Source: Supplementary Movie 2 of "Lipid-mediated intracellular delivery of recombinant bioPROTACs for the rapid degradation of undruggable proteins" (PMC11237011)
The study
The authors build bioPROTACs, fusion proteins that join a target-binding domain (a DARPin) to an E3 ubiquitin ligase domain and are designed to mark a chosen protein for destruction. They package the purified protein in lipid nanoparticles and test its delivery and activity in cultured human cells.

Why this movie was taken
It is one of a set comparing untreated cells with cells given a Ras-targeting bioPROTAC (IpaH9.8-K27) as protein or as mRNA. This one is the protein treatment, 200 nM in the K1 nanoparticle formulation. The cells are 293T cells stably expressing GFP-KRAS (green), the target protein, which associates with the inner face of the plasma membrane. They also carry a membrane marker, iRFP-CaaX, used for tracking cells; only green is seen in the frames supplied. Single panel, spinning-disk confocal, 40x air objective. Nanoparticles were pipetted into the wells before imaging, every 20 min for 12 h; the printed clock is HH:MM. The length of the white scale bar is not stated for the movie.

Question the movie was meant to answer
Does the GFP-KRAS signal change over 12 h after this treatment, and if so, when and in which cells?

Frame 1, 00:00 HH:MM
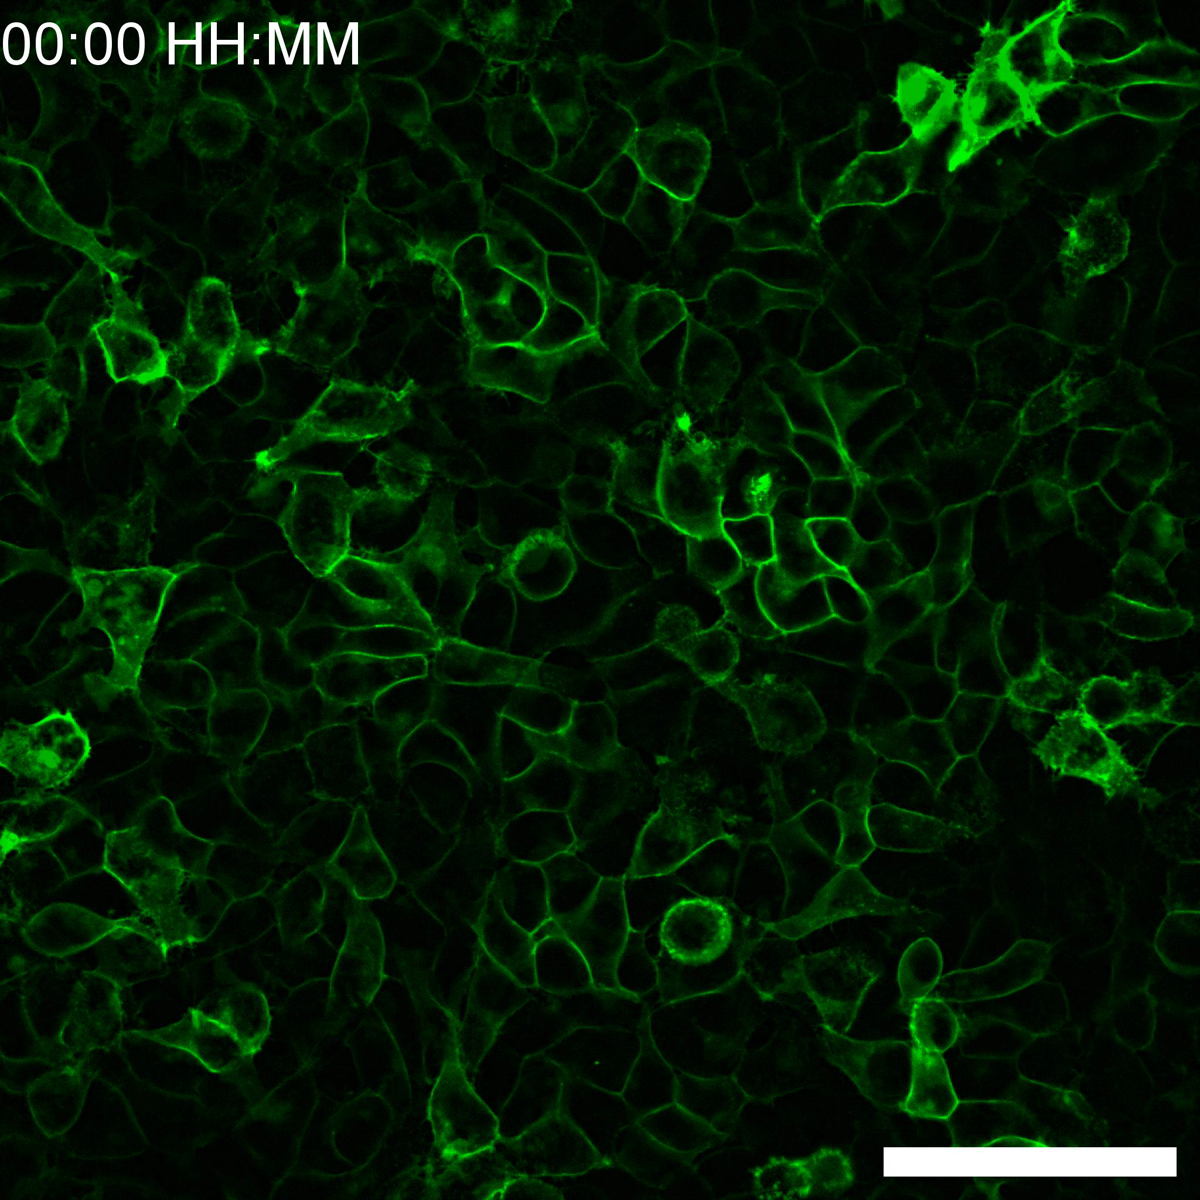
These 293T cells hold their GFP-KRAS mostly at the plasma membrane, so the nearly confluent sheet appears as a honeycomb of outlines around dark interiors. From other work, newly made KRAS is farnesylated at its C-terminal CaaX motif and then held on the inner leaflet by that lipid plus a second membrane-binding signal. Its level there reflects synthesis balanced against turnover.

The experiment tests whether turnover can be forced. The nanoparticles must be endocytosed and release their protein into the cytosol. There the K27 DARPin, known to prefer GDP-bound Ras, should bring IpaH9.8, a bacterial E3 ligase, to KRAS for ubiquitination and proteasomal destruction. Because the cargo is ready-made protein, no translation delay is expected.

At this first time point the target is plentiful and nothing yet indicates loss, although particles are already in the wells. Expression varies widely: a few cells are intensely bright, while many neighbours have only faint borders, so cells start with different amounts to degrade. Some bright cells also show internal signal and spots, probably endomembrane KRAS or membrane above or below the focal plane. Scattered round cells with complete rings are probably in mitosis or loosely attached. Dim cells cannot be counted as responders, since they are dim from the start.

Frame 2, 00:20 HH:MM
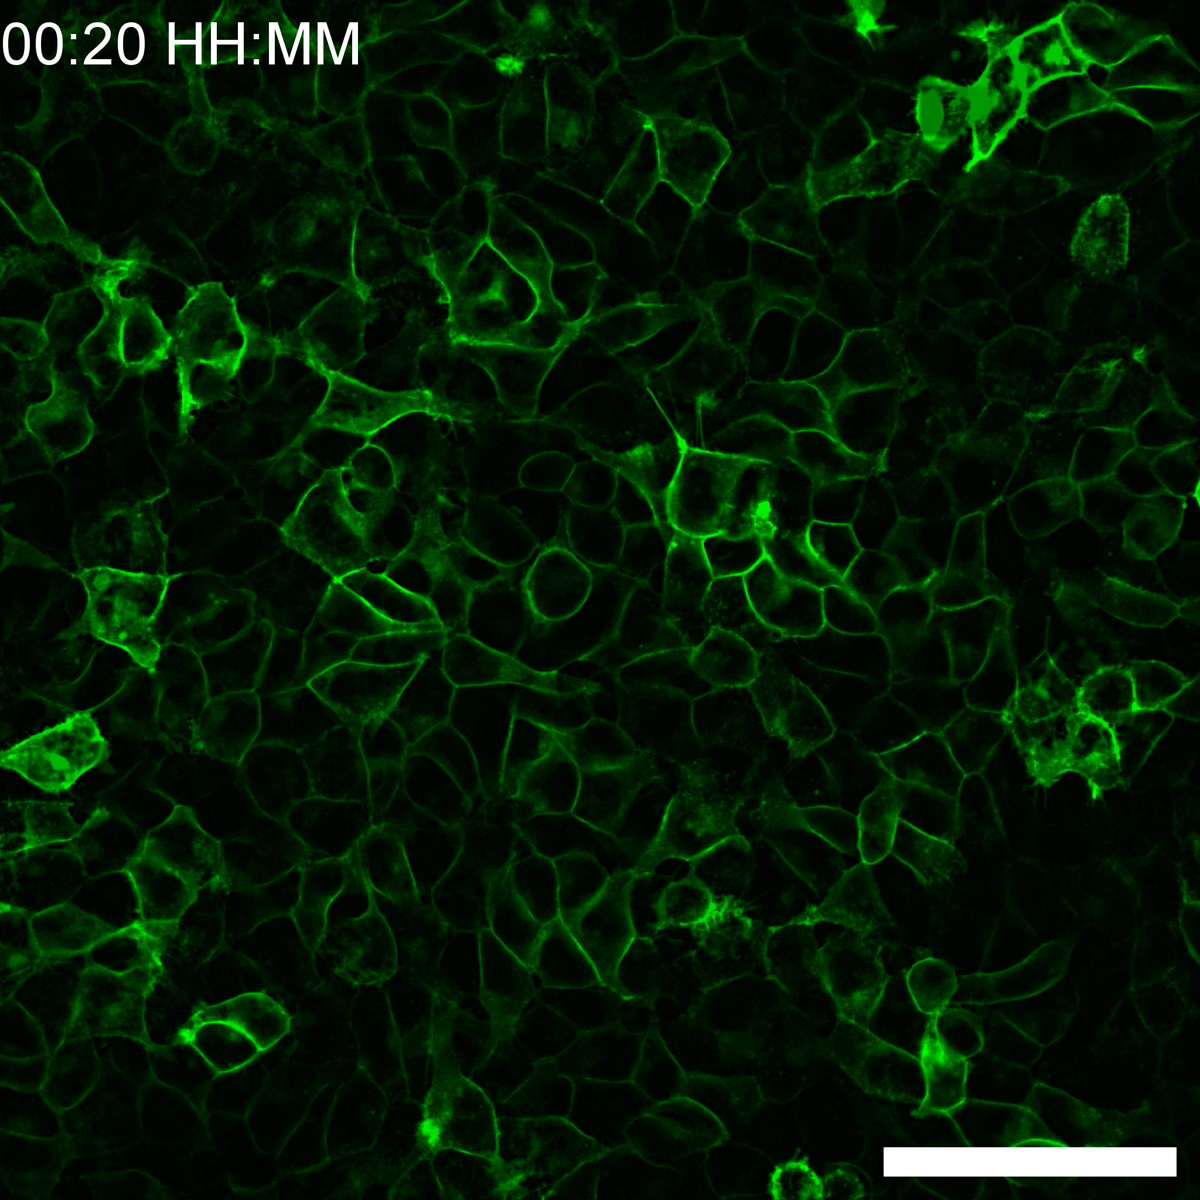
The cells are still holding their GFP-KRAS at the plasma membrane, with no sheet-wide loss in the first 20 min. The honeycomb persists, and the brightest cells, including the cluster with strong internal signal, remain bright. Particles are probably still being bound and endocytosed. Ligase must then escape endosomes and outpace KRAS synthesis before the pool visibly shrinks, so an unchanged signal says nothing yet about whether delivery has worked.

What changes is cell shape. One elongated cell has lost the bright tip at one end and now lies farther along in the other direction, as if it had pulled in a trailing end. One of the round cells now shows a smaller ring beside a spiky membrane fringe, which could be re-spreading or a neighbour's protrusions; I see no clear division. Local brightening and dimming at borders is better explained by this movement, with membrane folding or shifting through the focal plane, than by KRAS turnover.

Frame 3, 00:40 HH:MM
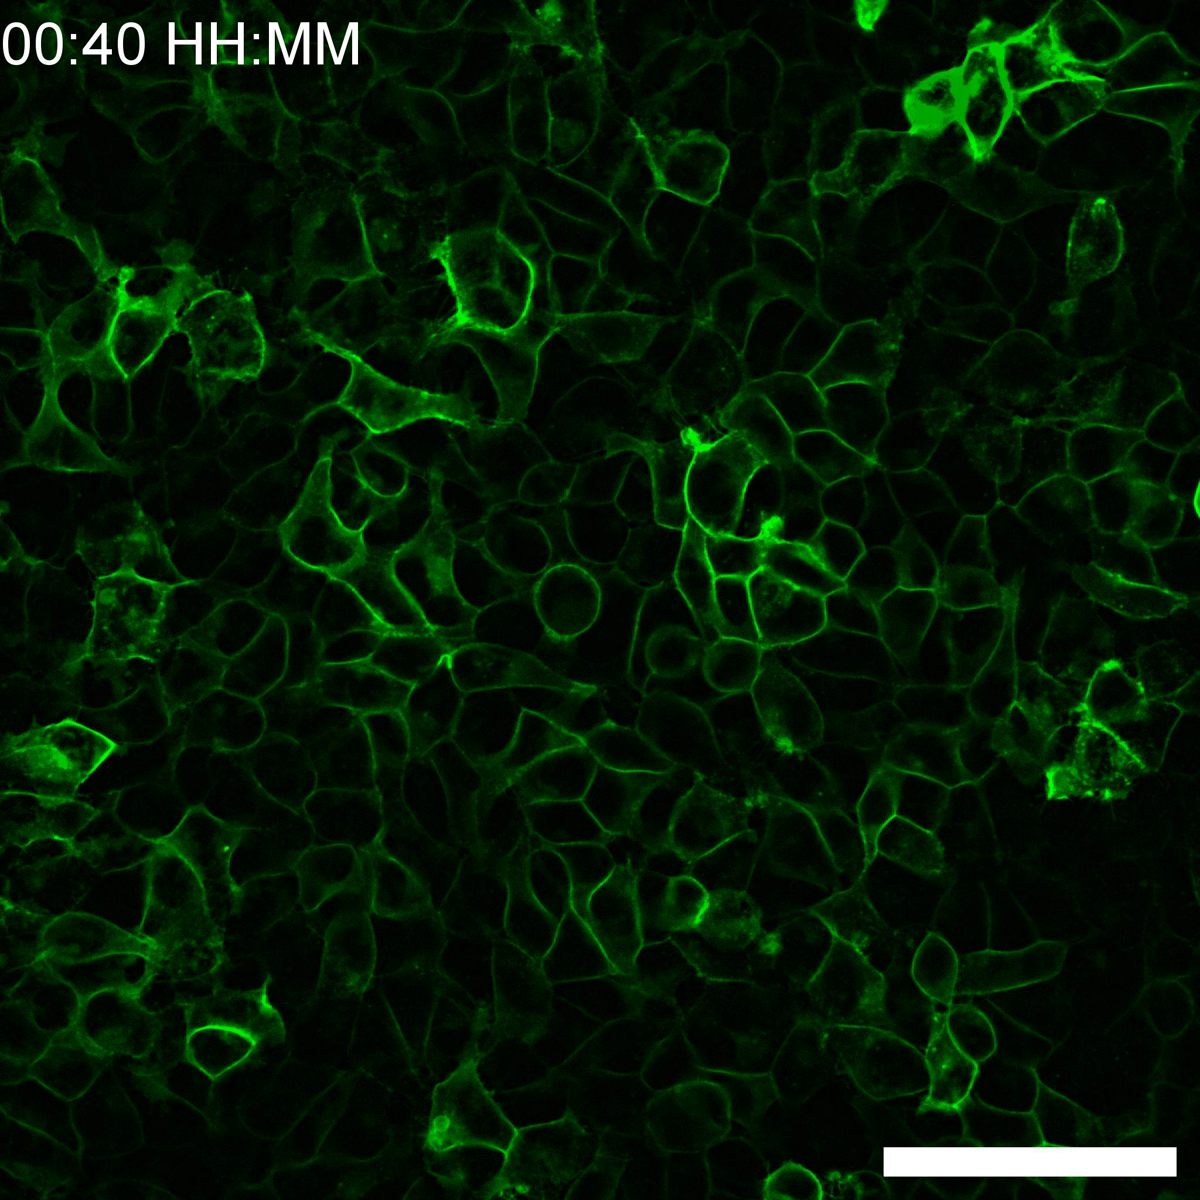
The sheet still keeps its GFP-KRAS at the plasma membrane 40 min after dosing, so any bioPROTAC that has reached the cytosol has not yet visibly outpaced KRAS supply. The whole-field signal is about 6% lower than at the start, no more than untreated cells vary over the same time. Faint and bright borders alike persist, and the brightest cluster stays near the display limit, where modest loss would be hard to see. A few bright cells do look different: one has drawn in its tail and now shows a thinner rim with interior specks, and another has less hazy internal signal but still has its outline and spots. Neighbours meanwhile have stronger borders. These opposite changes, alongside altered shapes, fit membrane folding and focus better than degradation, though early loss in single cells cannot be excluded. The specks could be endosomal KRAS or surface ruffles.

Where the spiky fringe lay beside a small ring, a rounded body now abuts it, so a daughter pair is possible but unproven. Elsewhere two round cells now sit side by side where only one was clear, while a lone round cell remains undivided.

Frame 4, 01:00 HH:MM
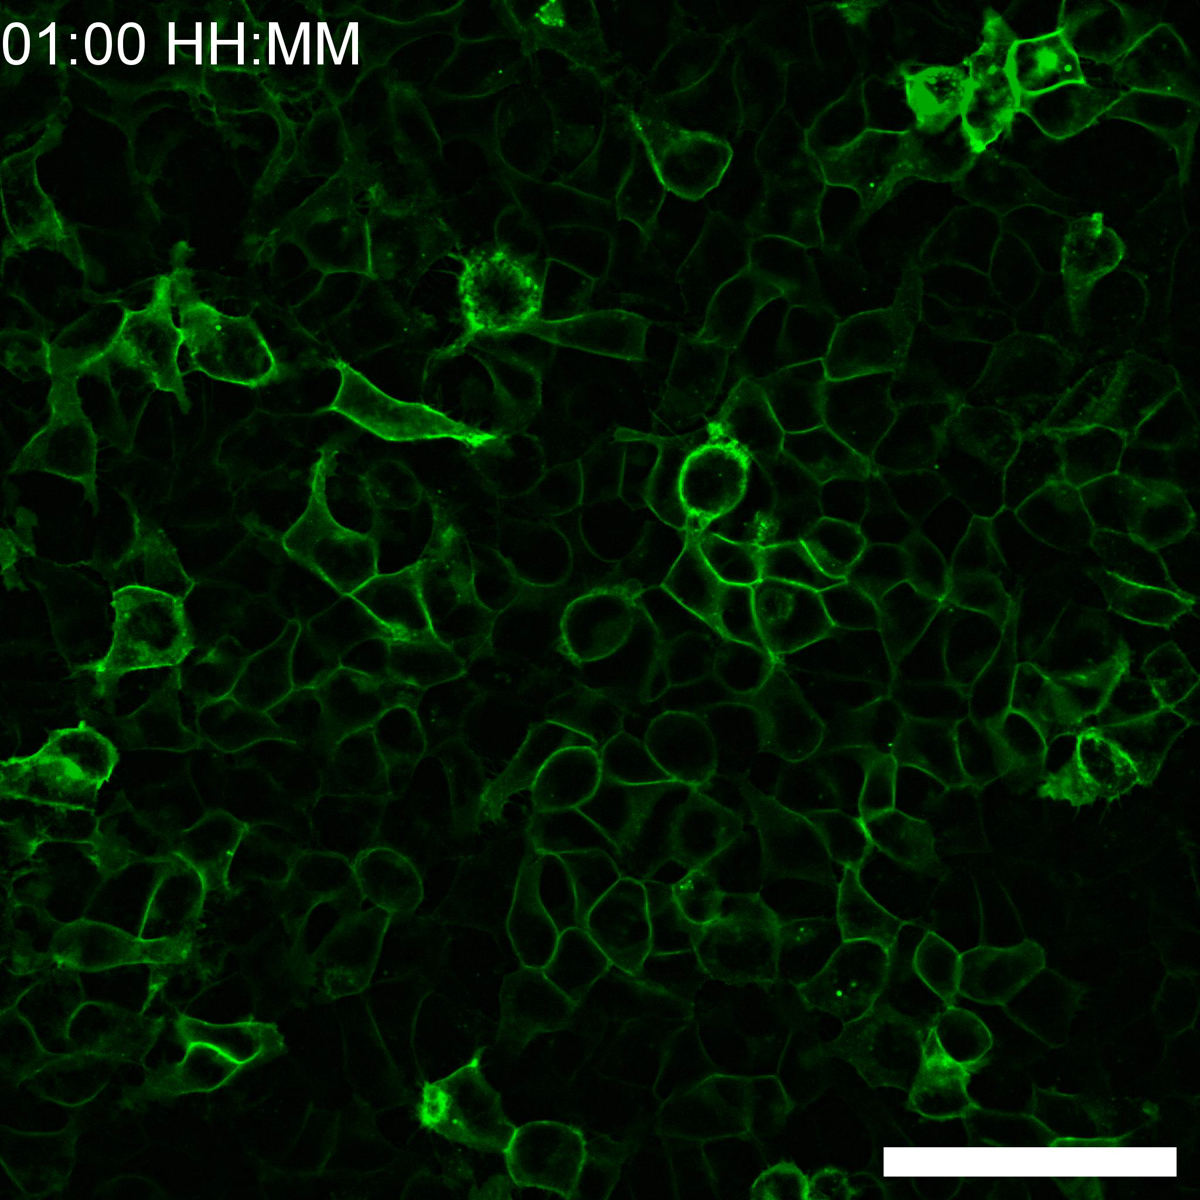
The cells are beginning to lose GFP-KRAS about an hour after dosing, although the honeycomb is still joined. The whole-field signal has fallen by about 16% since the start, against about 6% in untreated cells over the same hour, so turnover has probably just begun to exceed supply. The fall is broad but uneven: already faint borders in the upper and left parts of the sheet are fainter still, while those in the centre hardly change. The two bright cells that looked speckled at 00:40 now have firmer, more continuous rims, so their change was probably membrane shape or focal height rather than KRAS loss.

The clearest single-cell event is rounding. A large, bright polygonal cell has contracted into a ball with a beaded, spiky rim and thin strands trailing to its surroundings, probably retraction fibres and folded surplus membrane. Another near the centre has become a complete ring. Both could be entering mitosis, though detachment or stress is possible. Such rounding concentrates membrane KRAS without new synthesis. A few bright specks inside dimmer cells may be endosomal KRAS, but they do not show particle delivery, because the cargo is unlabelled here.

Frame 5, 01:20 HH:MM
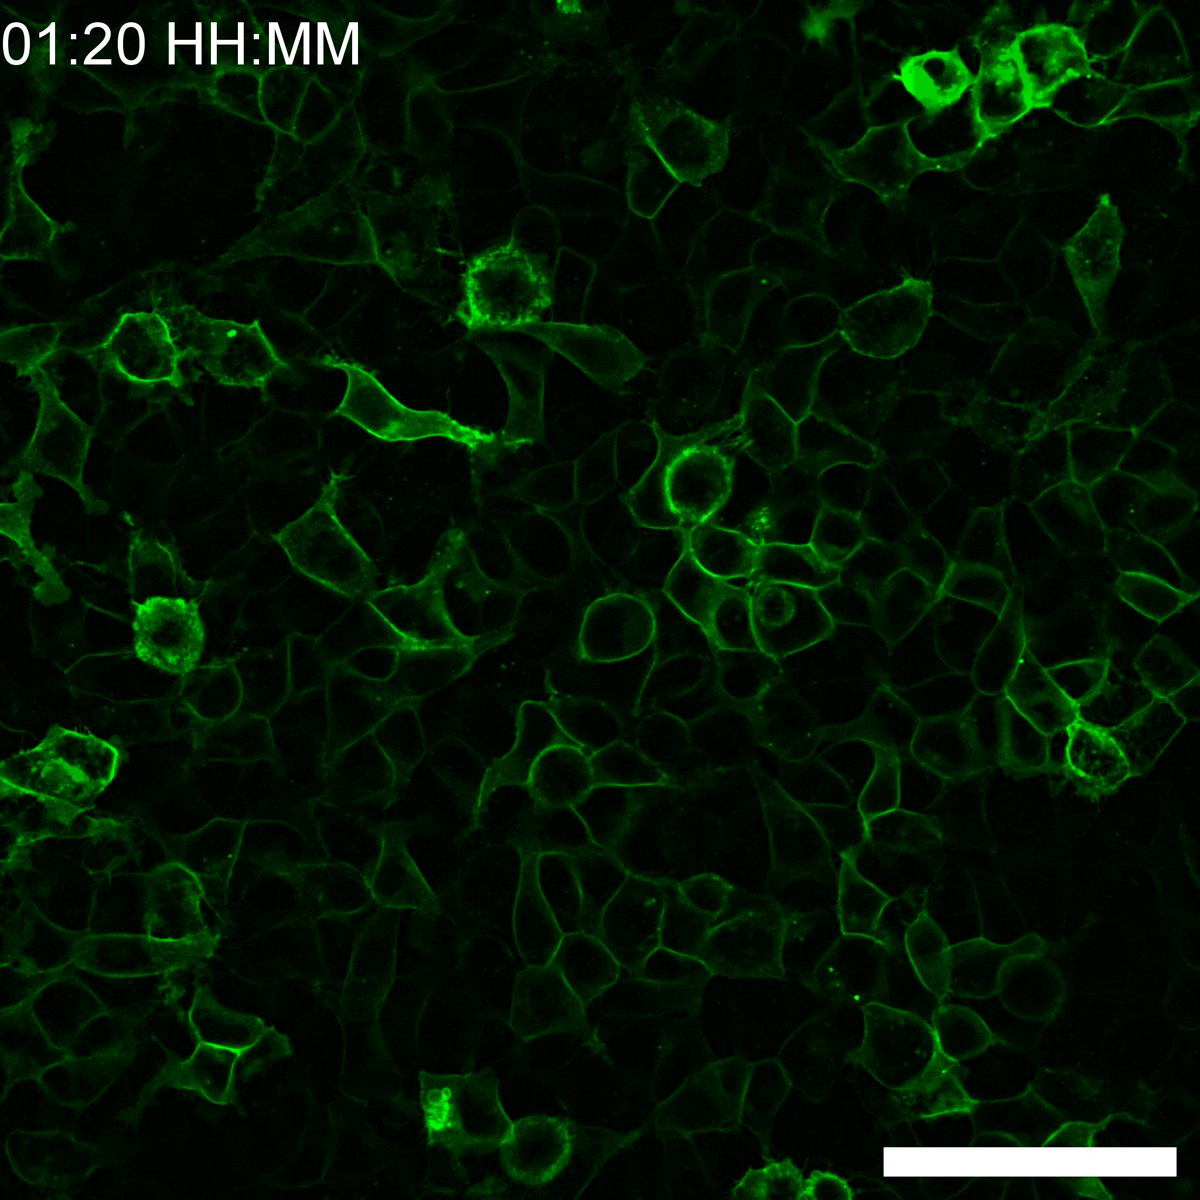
The cells are now losing GFP-KRAS faster than they replace it. The whole-field signal is about 27% below the start, whereas untreated cells stay only about 6% below and no longer fall, so bleaching is a poor explanation. Many modestly expressing cells have thinner, fainter borders than at 01:00, now including some near the centre and lower middle of the sheet, while most high expressers keep bright membranes. If ligase has reached the cytosol, small pools could become visibly depleted before large ones. A slight focus change could exaggerate the dimming in places, and several borders persist.

A second bright polygonal cell, at the left, has rounded into a compact ball, leaving thin strands attached to its surroundings. This resembles mitotic rounding with retraction fibres, and surplus membrane folding would explain its dense, grainy surface. The cell that rounded earlier remains an undivided, beaded ball, and the central rings have not divided either, so mitosis is still probable rather than shown. One bright cell near the bottom keeps a dense mass of small KRAS-lined rings, possibly macropinosomes or blebs, which do not report cargo uptake; its neighbour has rounded into a thick ring.

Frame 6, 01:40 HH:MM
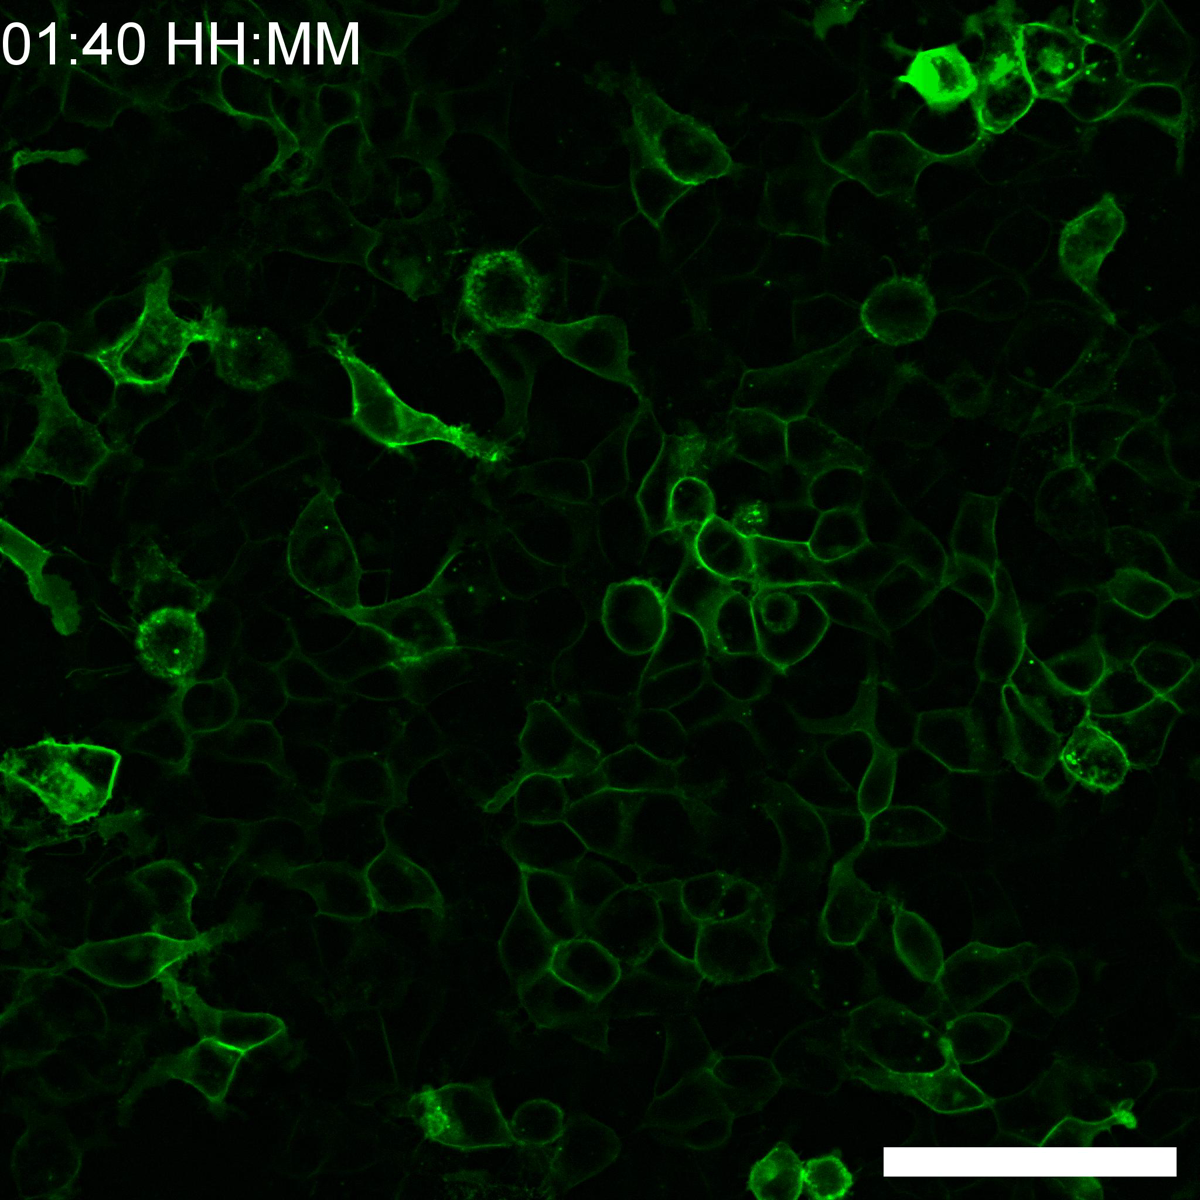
The cells keep losing GFP-KRAS, and about two fifths of the starting whole-field signal has now gone, while untreated cells hold theirs. Borders have thinned further across much of the sheet, and the dimming now reaches some strong expressers: in the brightest upper-right group, one cell has lost much of its membrane and internal signal, while its neighbour stays saturated. Such unevenness would fit cells receiving different ligase doses or starting with different KRAS pools. Many mid-level borders in the centre remain sharp and the bright cell at the left edge is undiminished, so lost focus cannot account for the fall.

The two balls that rounded earlier now show thinner, beaded rims around dark interiors. This may be KRAS loss, membrane smoothing or a different optical slice through each sphere. Neither has divided. An oval, pointed cell at upper right has newly rounded into a beaded ring, while a teardrop-shaped cell farther right has not. The large central ring is replaced by a smaller one beside a hazy patch, possibly a daughter pair with one cell out of focus.

